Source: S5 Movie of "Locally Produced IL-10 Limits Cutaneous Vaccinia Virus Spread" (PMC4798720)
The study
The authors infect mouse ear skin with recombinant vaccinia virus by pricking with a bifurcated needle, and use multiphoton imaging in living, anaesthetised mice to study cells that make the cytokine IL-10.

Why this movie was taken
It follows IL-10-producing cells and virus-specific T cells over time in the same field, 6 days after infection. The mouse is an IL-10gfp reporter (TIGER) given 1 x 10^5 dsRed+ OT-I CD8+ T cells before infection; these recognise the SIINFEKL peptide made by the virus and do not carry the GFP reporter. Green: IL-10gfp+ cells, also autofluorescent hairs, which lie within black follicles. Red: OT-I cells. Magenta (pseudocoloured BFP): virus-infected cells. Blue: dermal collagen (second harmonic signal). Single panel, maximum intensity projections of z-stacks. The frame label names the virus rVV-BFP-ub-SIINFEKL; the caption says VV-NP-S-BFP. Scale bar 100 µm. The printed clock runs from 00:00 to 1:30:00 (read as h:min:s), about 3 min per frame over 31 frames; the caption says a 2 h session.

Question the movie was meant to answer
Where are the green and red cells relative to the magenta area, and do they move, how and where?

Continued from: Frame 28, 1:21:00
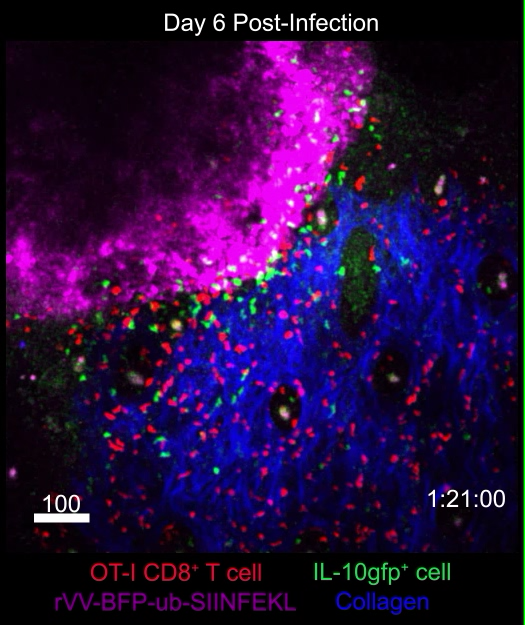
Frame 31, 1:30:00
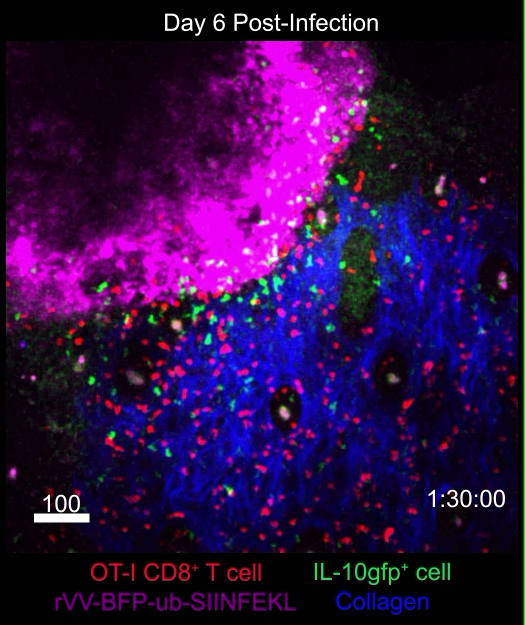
OT-I cells and IL-10gfp+ cells end the session as they began, concentrated at the infected margin and moving locally, with no collective migration toward virus or away from it. On the lesion side, two neighbouring OT-I cells stay within about 10 µm of their positions for nine minutes, so some T cells beyond the strongest infection are held there; antigen recognition or damaged tissue could explain this.

In the BFP-poor lower border, an OT-I cell and an IL-10gfp+ cell stay about 20-25 µm apart. The IL-10gfp+ cell dims at 1:24:00, then stretches, consistent with probing. Just outside the band, the stationary OT-I cell changes outline at last, and an IL-10gfp+ cell overlaps it by 1:30:00. Both associations leave time for local IL-10 exposure but do not show signalling. The cell at the gap near the bend keeps to the edge, while OT-I cells outside the upper band stretch within their neighbourhood.

BFP broadens toward the lesion interior by 1:30:00, while the outer edge moves only a few micrometres. After the repeated swings in detection, this is not evidence of spread; fewer visible OT-I cells in the band probably reflects masking. Collagen brightens slightly over the same minutes, so the imaged depth may also be creeping.

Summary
Vaccinia-infected cells form a band at the lesion margin, where host IL-10gfp+ cells share tissue with OT-I CD8+ T cells that can recognise viral SIINFEKL. T cells can limit virus by killing or releasing cytokines; IL-10 from nearby cells could restrain them and limit damage, although neither activity is shown here. At 00:00 IL-10gfp+ cells are concentrated in and beside the band, while OT-I cells occupy the margin and much of the collagen-rich dermis. This arrangement lasts to 1:30:00, although individual cells keep changing place within it. IL-10gfp+ cells stretch, round up and crawl locally (24:00, 1:00:00), and OT-I cells outside the upper band jostle within one neighbourhood (57:00-1:18:00). OT-I cells are revealed within infected tissue at 06:00, 30:00, 1:06:00 and 1:15:00, when BFP dims. BFP changes together in the band and distant hairs, in step throughout, with no matching swings in collagen, so these changes reflect detection. At similar detection, the lower arm's outer edge lies only about 10-20 µm further out by 1:30:00 than at 15:00-27:00. Collagen brightens by about a fifth after 54:00, so slow depth drift could explain that shift; there is no clear evidence of spread or clearance.

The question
The movie answers clearly where most cells are, and partly how they move. IL-10gfp+ cells occupy the infected band and its outer border, with fewer in the dermis (00:00, 48:00, 1:12:00). OT-I cells overlap them there, best seen at 06:00, 30:00 and 1:15:00, but also spread widely through the dermis; a few lie on the lesion side (1:15:00-1:30:00). Both populations move slowly and locally. Linking nearest cells gives a median shift of about 3 µm between frames for dermal OT-I cells and 4 µm for IL-10gfp+ cells at the band and border, roughly 1 µm per minute, with a minority moving 10-20 µm; faster cells would escape this linking. Dermal OT-I cells show no net drift toward or away from virus. Three-minute sampling, projection, depth drift and BFP masking leave individual paths, contacts, relative speeds and entry into the band uncertain.

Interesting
1. One OT-I cell just outside the lower arm stays within about 5-10 µm from 00:00 to about 1:21:00, and an IL-10gfp+ cell touches or overlaps it in every frame to 1:30:00. Neighbours change, and one appears to slide around it (1:03:00-1:12:00). I am fairly sure of the stationary cell and its proximity to IL-10 producers, but not of one lasting partner or of signalling. Antigen could hold it: in influenza-infected mouse trachea, blocking SIINFEKL on MHC class I raised CD8+ T-cell speed from about 2 to 3-4 µm per minute (PMC5028057). Test with that block, a calcium reporter, phospho-STAT3 staining and IL-10 receptor blockade.

2. Some cells are anchored inside infected tissue. An IL-10gfp+ cell at a BFP-poor gap near the bend keeps within about 10 µm from 24:00 to 1:30:00, and two OT-I cells persist on the lesion side at 1:21:00-1:30:00. Their presence is fairly certain, the cause unknown: antigen, adhesion or tissue damage. Compare antigen-specific with non-specific T cells there, with a death marker and faster three-dimensional tracking.

3. OT-I cells outside the upper band wax and wane: a loose crescent at 00:00 shrinks by about 24:00-36:00, fills again by 42:00-1:06:00 and ends at about half its first area. Cells may gather at a vessel, follicle or antigen-presenting cell, then disperse. This is moderately certain, since BFP masking and depth drift contribute. Label vessels and antigen-presenting cells.

